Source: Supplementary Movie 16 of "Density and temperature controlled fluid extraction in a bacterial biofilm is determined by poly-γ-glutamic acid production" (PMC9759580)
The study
The authors place a 3 µL drop of B. subtilis (NCIB 3610 or mutants derived from it) on MSgg agar, a biofilm-promoting medium, let it dry, and film the first hours of colony growth. They test how matrix components, cell density and temperature affect the young colony. Drying leaves a dense ring of cells at the drop's edge (the 'coffee ring') and a sparser interior.

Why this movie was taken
It is one of two edited and annotated movies of the epsA-O deletion strain, which cannot make the biofilm's extracellular polysaccharide (EPS). Single panel, brightfield, greyscale, no fluorescent marker, taken from below through the agar. Much of one colony is in view, with bare agar outside it; the black side bars are padding. The printed clock runs from 0 to 500 min; scale bar 500 µm. Temperature is probably 38 °C, but is not stated for this movie. Whether 0 min is the moment of deposition is also not stated. Text or marks may be overlaid.

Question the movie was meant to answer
Without EPS, what changes are seen at the colony's edge and in its interior during early growth, where and when?

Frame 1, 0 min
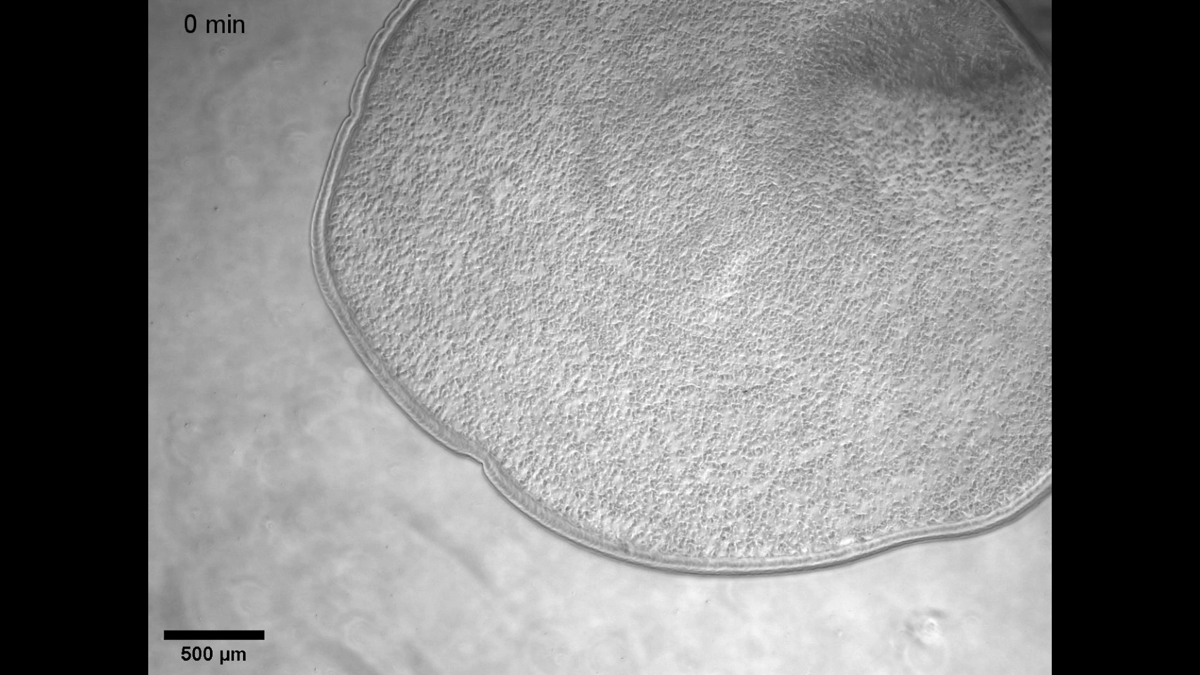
This is a founding population of *Bacillus subtilis* rods on MSgg agar, fed and wetted from below and confined above by the liquid surface. In the wild type, some cells are motile while others form chains and secrete matrix: EPS from the epsA-O products, TasA fibres and a BslA surface coat. In other work, EPS helps hold cells together; whether it also spreads the colony by drawing in water is disputed, because direct imaging attributed expansion to division at the periphery (PMC9486643). The same operon encodes EpsE, a clutch that stops the flagellar motor as cells turn to matrix production (PMC3000366). This mutant therefore lacks both EPS and one known brake on swimming, but should still make the other components. The movie asks what growth, motility, surfactant and the remaining matrix can do at the edge and in the interior.

At the start, drying has already sorted the cells. The coffee ring is a continuous smooth band roughly 100 µm wide, where cells are probably packed too tightly to show as separate clumps. Inside, cells form a finely grained, patchy lawn, with a denser, streaked patch toward the colony's centre, probably an uneven deposit left by drying. Notches in the rim most likely record where the drop's contact line pinned. The agar outside is bare, so no expansion is evident yet. Brightfield contrast reports cell density and thickness here; individual rods, and hence chaining or swimming, cannot be resolved.

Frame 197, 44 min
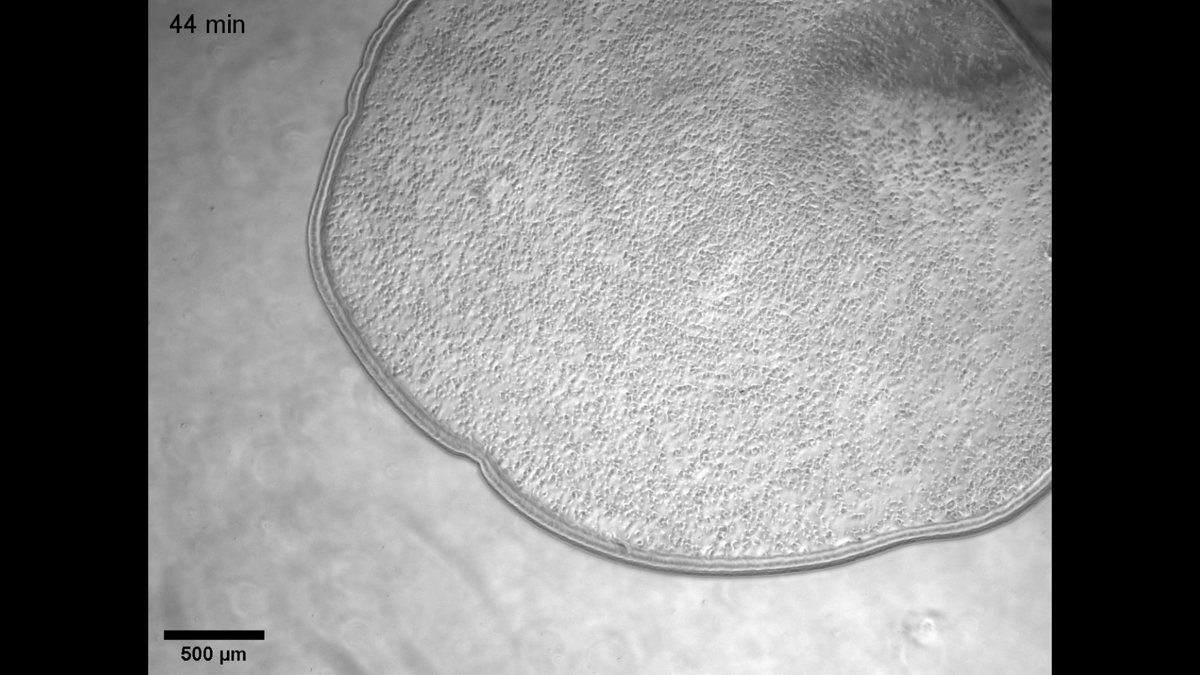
The colony stays within its drying-set footprint and has probably only begun to grow. The rim keeps its notches and has not advanced: the edge shifts by about 13 µm, but specks in the bare agar and the whole lawn shift with it, so this is drift rather than spreading. Forty-four minutes probably allows about one division at most, especially if cells are still adjusting from liquid culture to a glycerol-glutamate medium on a surface. Added cells could therefore fill gaps or thicken the layer without pushing the edge outward.

The interior changes little. The lawn keeps almost the same grains in the same places, so the cell layer is neither stirred nor drawing together into clusters. The grains become slightly fewer, with smoother spaces between them, most clearly beside the dense central patch, which itself persists. They are therefore probably gaps or steps in a thin layer that dividing cells are beginning to fill. The coffee ring changes more than the lawn, its boundaries looking crisper, consistent with slight thickening, though a small focus change could add to this. No EPS-dependent difference can be inferred yet, because wild-type cells may have produced little matrix this early.

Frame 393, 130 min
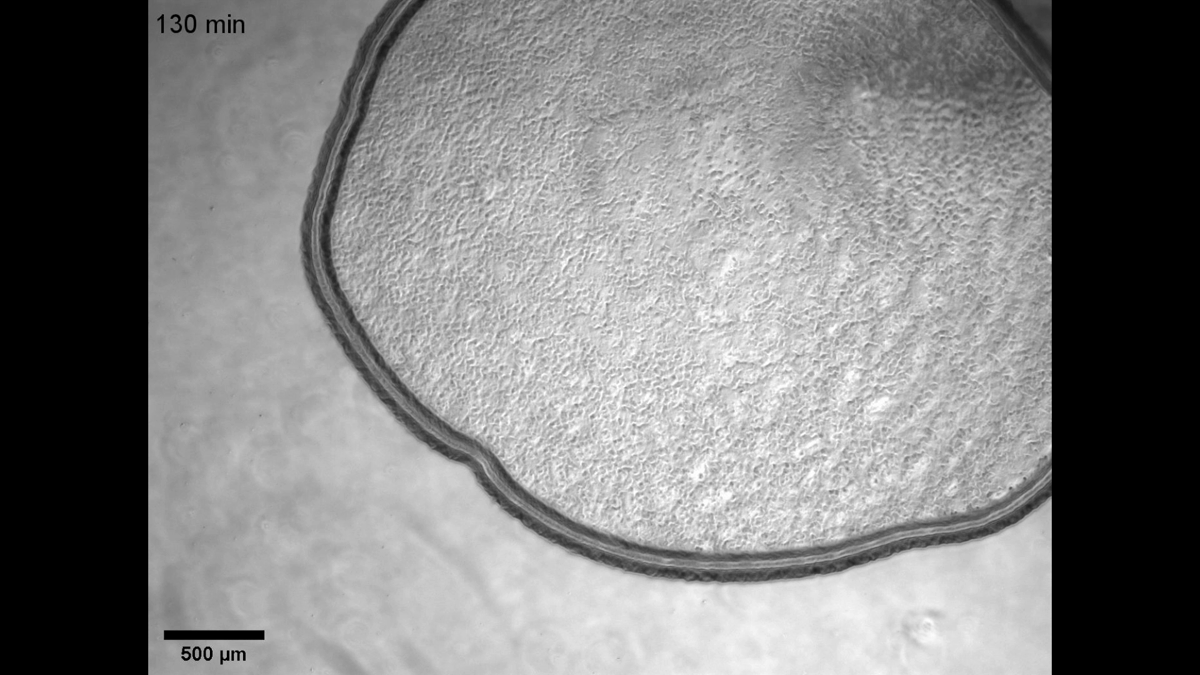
The mutant colony is now clearly growing, filling its interior while its edge only creeps. The lawn's grains thin out to scattered dots by about 72 min, as expected if they are gaps that dividing cells fill. A finer, worm-like texture then returns patchily, covers most of the lawn by about 100 min, partly smooths near 116 min and roughens again by 130 min. Both turnovers begin beside the rim and reach the centre about 15-20 min later. This sequence suggests successive cell layers filling and being overgrown, slightly sooner near the dense ring, though brightfield cannot count layers. The dense central patch stands out less as its surroundings catch up.

The coffee ring darkens steadily, probably as packed cells pile up and its sides steepen enough to deflect light. Its outer margin gains about 30 µm on average, creeping at roughly 0.2 µm/min at first and about 0.5 µm/min after 100 min. Agar specks stay put, so this is true expansion, with a slightly ragged front. Growth pressure could drive it without EPS; surfactant may help, but swimming cannot be judged.

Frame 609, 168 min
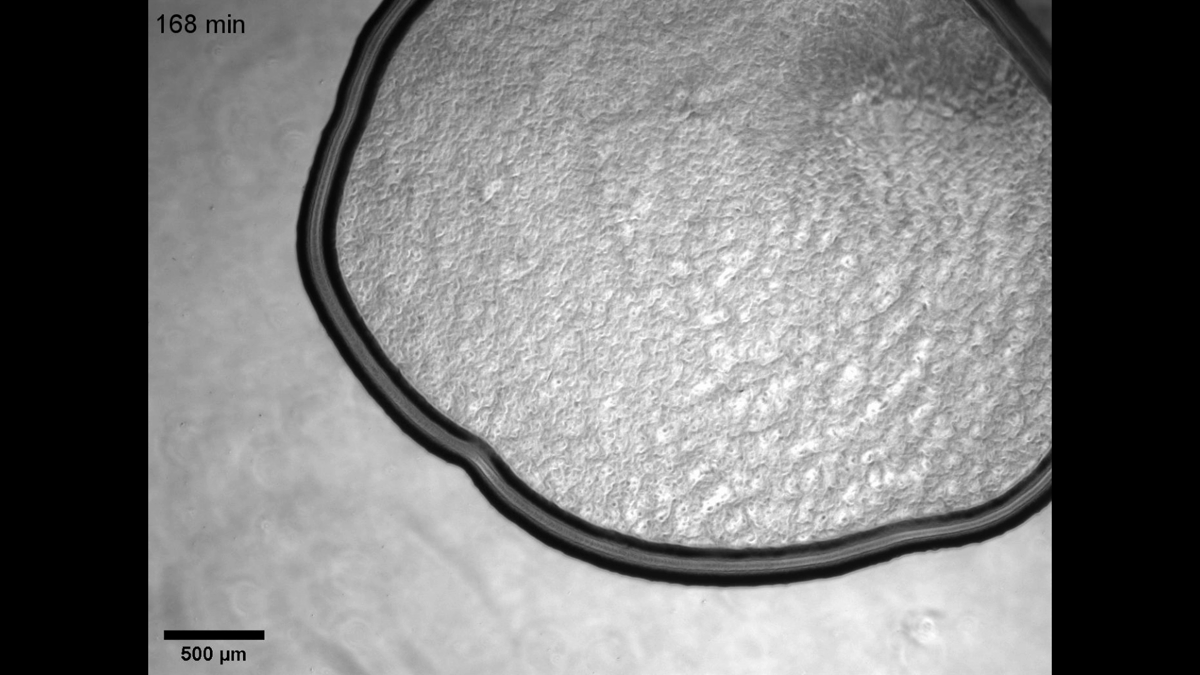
The coffee ring has changed from a stack of cells with a frayed edge into a smooth, glossy, steep-sided ridge, probably because liquid has entered it; the authors' annotated copy of this recording reads the gloss in the same way. Its outer margin is still ragged and flecked at 160 min but much more even by 166-168 min, less time than a typical division on this medium, so growth alone is unlikely to explain it. The ridge's lengthwise lines stay almost unchanged from one image to the next, so wetting comes before any visible stirring of its cells. Surface tension could then round the wetter rim, with osmolytes other than EPS, or surfactant, helping to draw in and spread the liquid. Swimming is not resolved. Whatever the cause, it does not require EPS.

The rim gains about 25 µm outward and slightly more inward. Its near-black flanks around a lighter core suggest slopes deflecting light. The interior changes more gradually: its worm-like texture softens into broader folds and bright, dark-centred spots, probably from uneven thickening, while the dense central patch persists.

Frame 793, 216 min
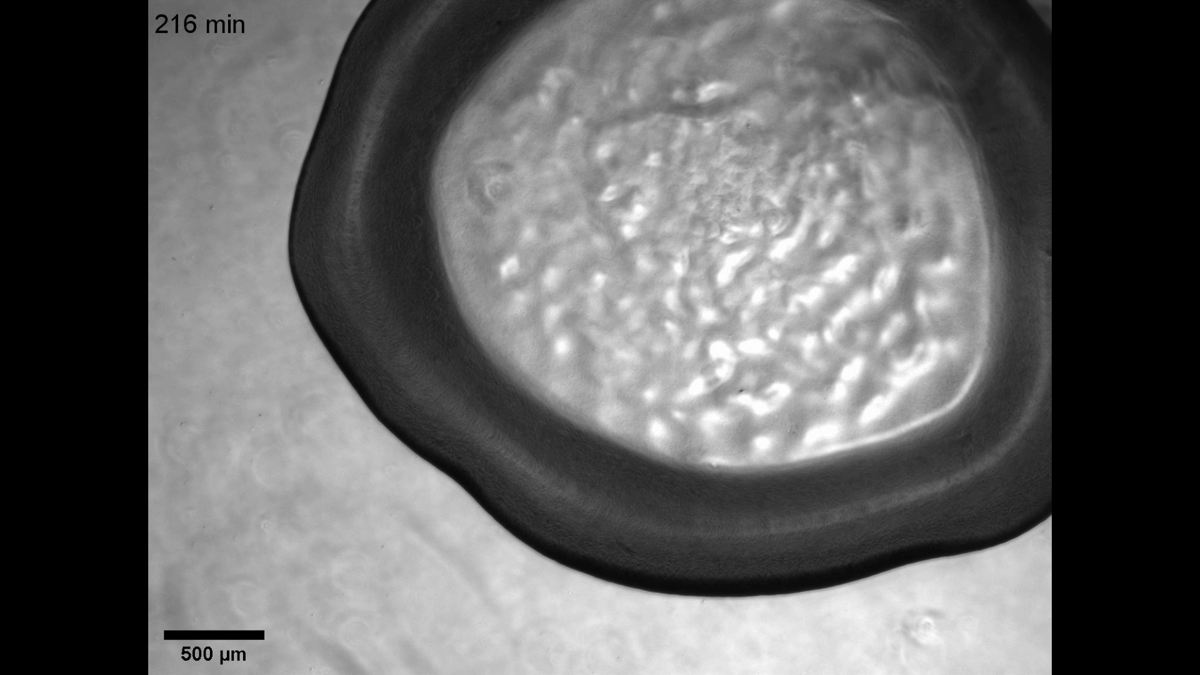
The rim is now invading the colony's interior far faster than it spreads onto fresh agar, and its contents have started to move. Its inner margin advances roughly 350-490 µm, speeding up from a few µm/min to about 12-15 µm/min after 200 min. The outer margin first joins in, peaking near 2 µm/min around 175 min and gaining about 45 µm by 200 min, then almost stops. The band widens more than threefold in 48 min, so division is unlikely to account for it alone.

From about 180 min the fine texture inside the band is replaced within the 2 min between images, while the lawn ahead and the bare agar keep theirs. This stirring zone begins beside the inner margin and follows it inward. The rim is therefore probably a deepening fluid layer carrying moving cells over a moist lawn, while drier agar holds back its outer edge. Swimming, bulk flow or both could renew the texture. Loss of the near-black inner flank by 216 min fits a flattening slope, and the notch softens.

Smooth, lens-like bright swellings replace the lawn's fine texture, first beside the rim, suggesting a thickening, wetter layer. Without EPS, water may be drawn in by other osmolytes; surfactant may aid spreading.

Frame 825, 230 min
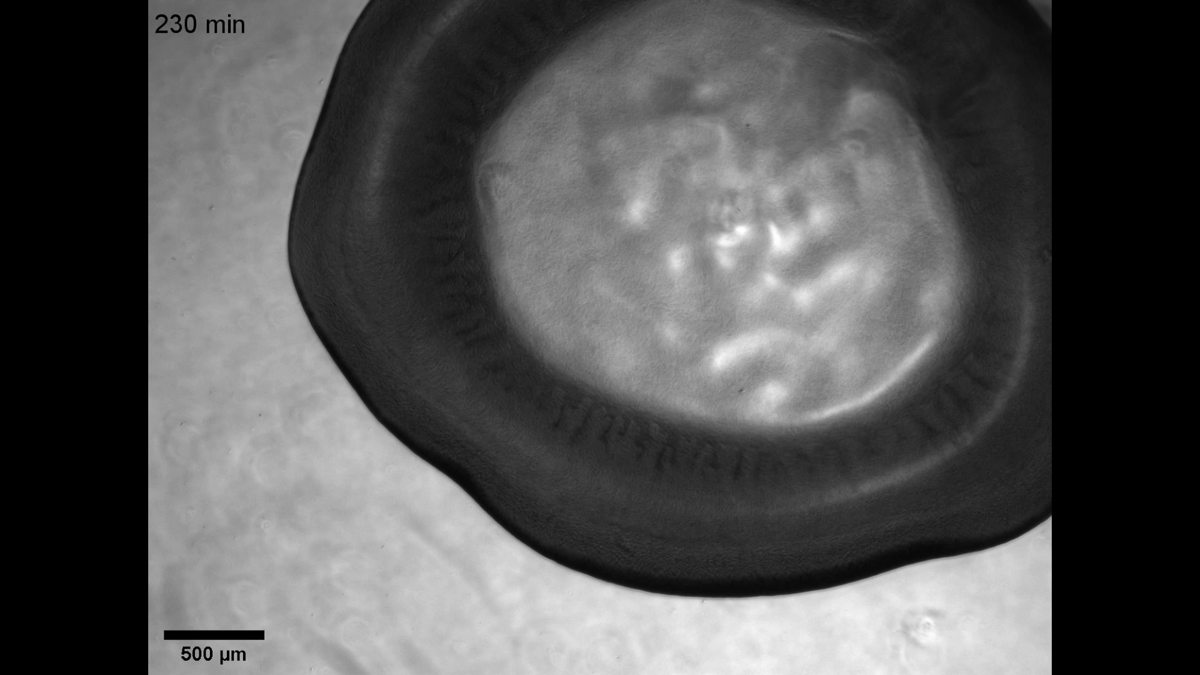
The rim keeps flowing into the interior while its outer edge stays pinned. The inner margin gains roughly 180-225 µm in 14 min, about 13-16 µm/min, but the outer margin gains only a few µm. The rim's lighter crest also shifts inward by about 100 µm, and the band's fine texture keeps being replaced between images. Both support bulk movement of a fluid, stirred layer over simple growth at the inner edge.

From about 222 min, the rim develops radial streaks just behind its inner front, which are clear by 226 min. They are probably alternating cell-rich and cell-poor strips or differences in depth. The authors' annotated copy calls this pattern a fingering instability, which would fit a wet layer advancing over a moister, thinner one. Sideways compression as the ring closes inward, or collective swimming, could also contribute, and the frames cannot separate these.

The lawn smooths from the rim toward the centre. Its small swellings fade or merge into fewer, broader ones, and the fine-grained remnant nearly vanishes. A deepening, fluid layer whose surface levels out would explain this within minutes, and without EPS.

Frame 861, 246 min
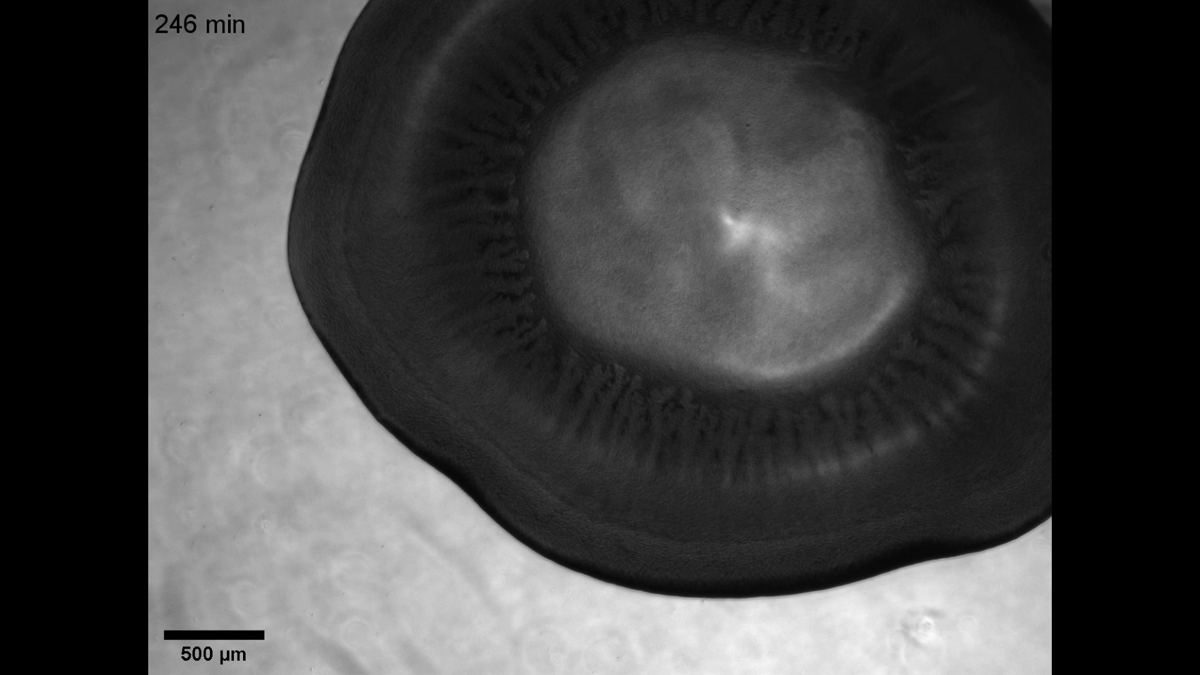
The rim keeps flowing into the interior at about the same pace. Its inner margin advances roughly 180-300 µm in 16 min, passing over a speck that stays fixed, while the outer margin again barely moves. The open lawn loses about 40% of its area. The crest also moves inward, by about 150 µm, and dims, which supports a ridge slumping and flattening rather than growing only at its inner front.

The rim's radial streaks roughly double in length, with inner ends following the front and outer ends reaching the crest. Their inner ends become lobed and branched, so cells are probably separating into denser and sparser lanes as they are carried inward. The streaked belt largely keeps its pattern from one image to the next, whereas the layer just behind it is renewed. The lanes therefore persist within a fluid whose cells are otherwise being mixed. Branching favours a flow instability slightly over simple sideways compression, but collective swimming remains possible.

The lawn darkens while the bare agar does not, suggesting more cells or depth. Its swellings fade steadily until one bright patch persists near the centre, consistent with a levelling fluid surface. None of this requires EPS.

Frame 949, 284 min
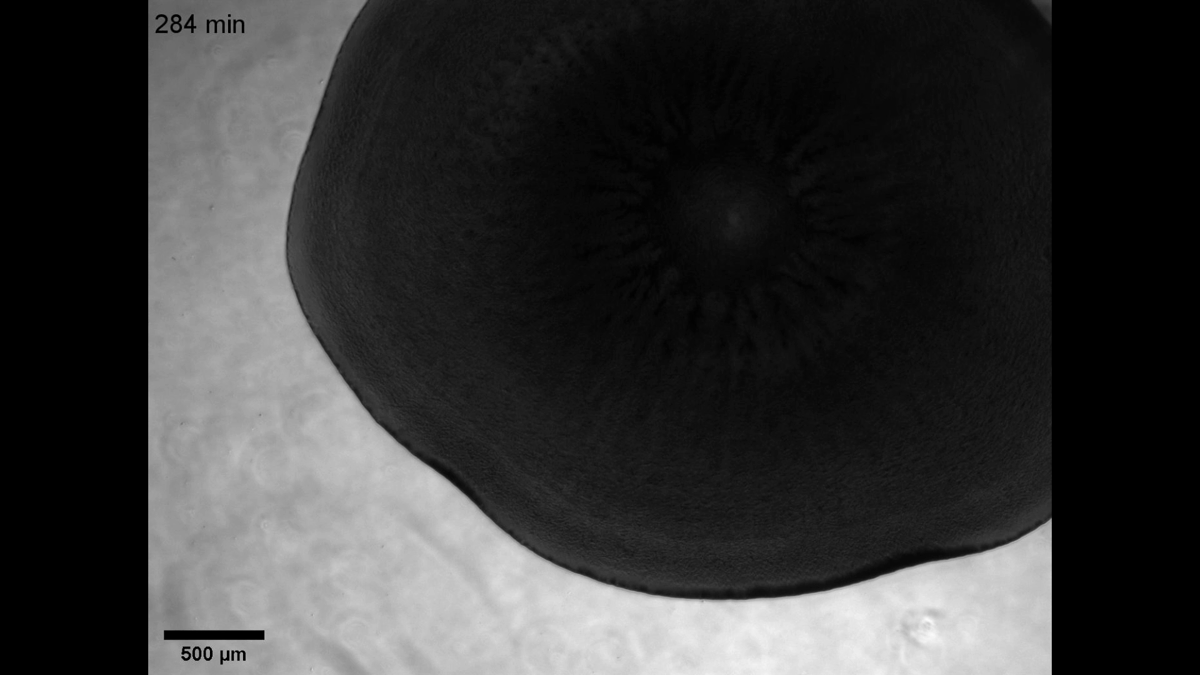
The colony is closing its open interior and changing from a ring towards a single mound. The inner front advances roughly another 400-700 µm in 38 min, near its earlier pace, leaving only a dim central spot, while the outer margin gains hardly anything. The crest is gone by about 278 min, and the centre is now darker than the periphery. Slumping alone would only level the layer, so surface tension may be pulling the wet colony into a pinned dome, like a sessile drop, though inward swimming could also concentrate cells.

Behind the front the stirred zone spreads until, by 284 min, most of the layer outside the streaks renews its fine texture within 2 min, without the margin moving. That is more than front advance alone should produce, so swimming cells are a likely source, though none is resolved.

The remaining lawn darkens ahead of the front, so cells or liquid are probably accumulating there already. Only the outermost 100 µm or so pales and loses its black edge, consistent with a gentler marginal slope; the layer farther in darkens.

The streaks travel inward with the front and fade behind it, so they mark transient cell-density or depth differences rather than fixed wrinkles. EPS is not needed for this closure.

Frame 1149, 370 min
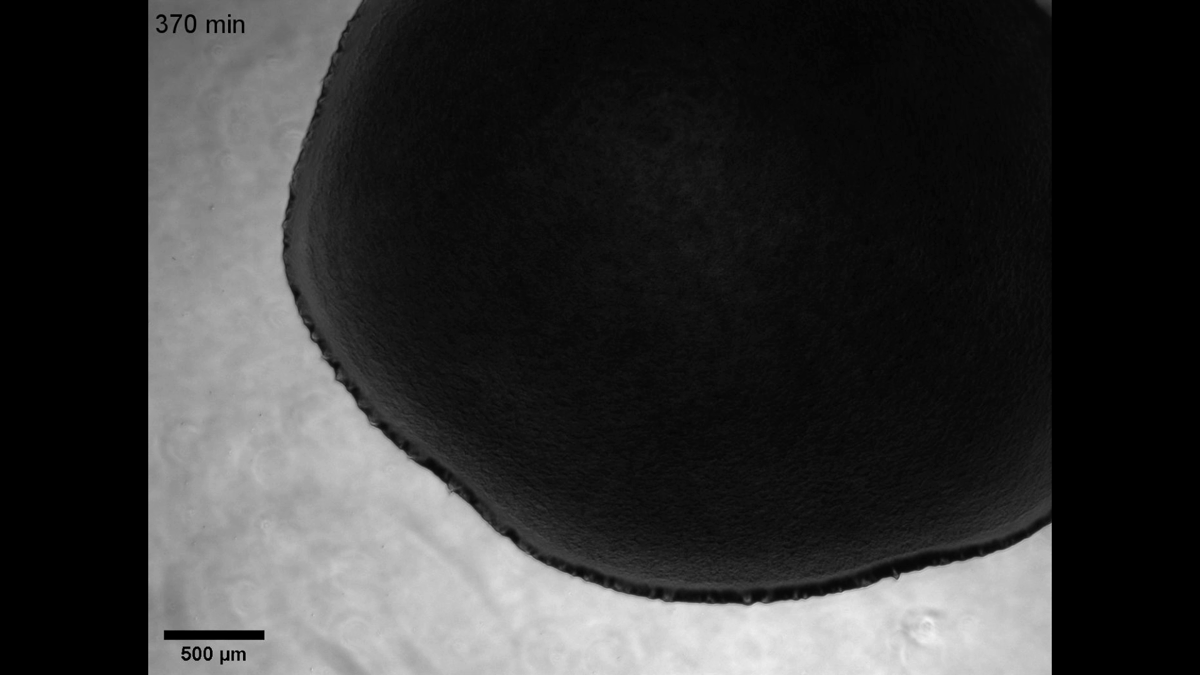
The mutant colony has closed its interior and become one continuous, actively stirred mound. The last dim spot and the streaks are gone by 298 min. From then on the fine texture nearly everywhere is renewed within the 2 min between images, while the agar outside and the margin itself stay put. Continual stirring without net displacement points to swimming cells in a fluid layer, and the authors' annotated copy of this recording also reports motility across the whole colony. Single cells are not resolved.

Mixing would explain why the mound then evens out. The centre is darkest at about 300 min, but the outer zone darkens from about 310 min while the centre lightens, until a faint paler patch stands out near the centre from about 342 min. Division probably adds cells meanwhile; brightfield cannot separate cell number from surface curvature.

The edge changes later. Its black border, thinned earlier, broadens to roughly 50-75 µm along much of the rim, consistent with a filling mound steepening behind a pinned margin. From about 325 min the margin becomes finely scalloped, and by 370 min small teeth line it, though it has gained only about 20 µm. Growth pressure or fluid leaking past pinning points could push cells out locally. EPS is needed neither for whole-colony stirring nor for these first teeth.

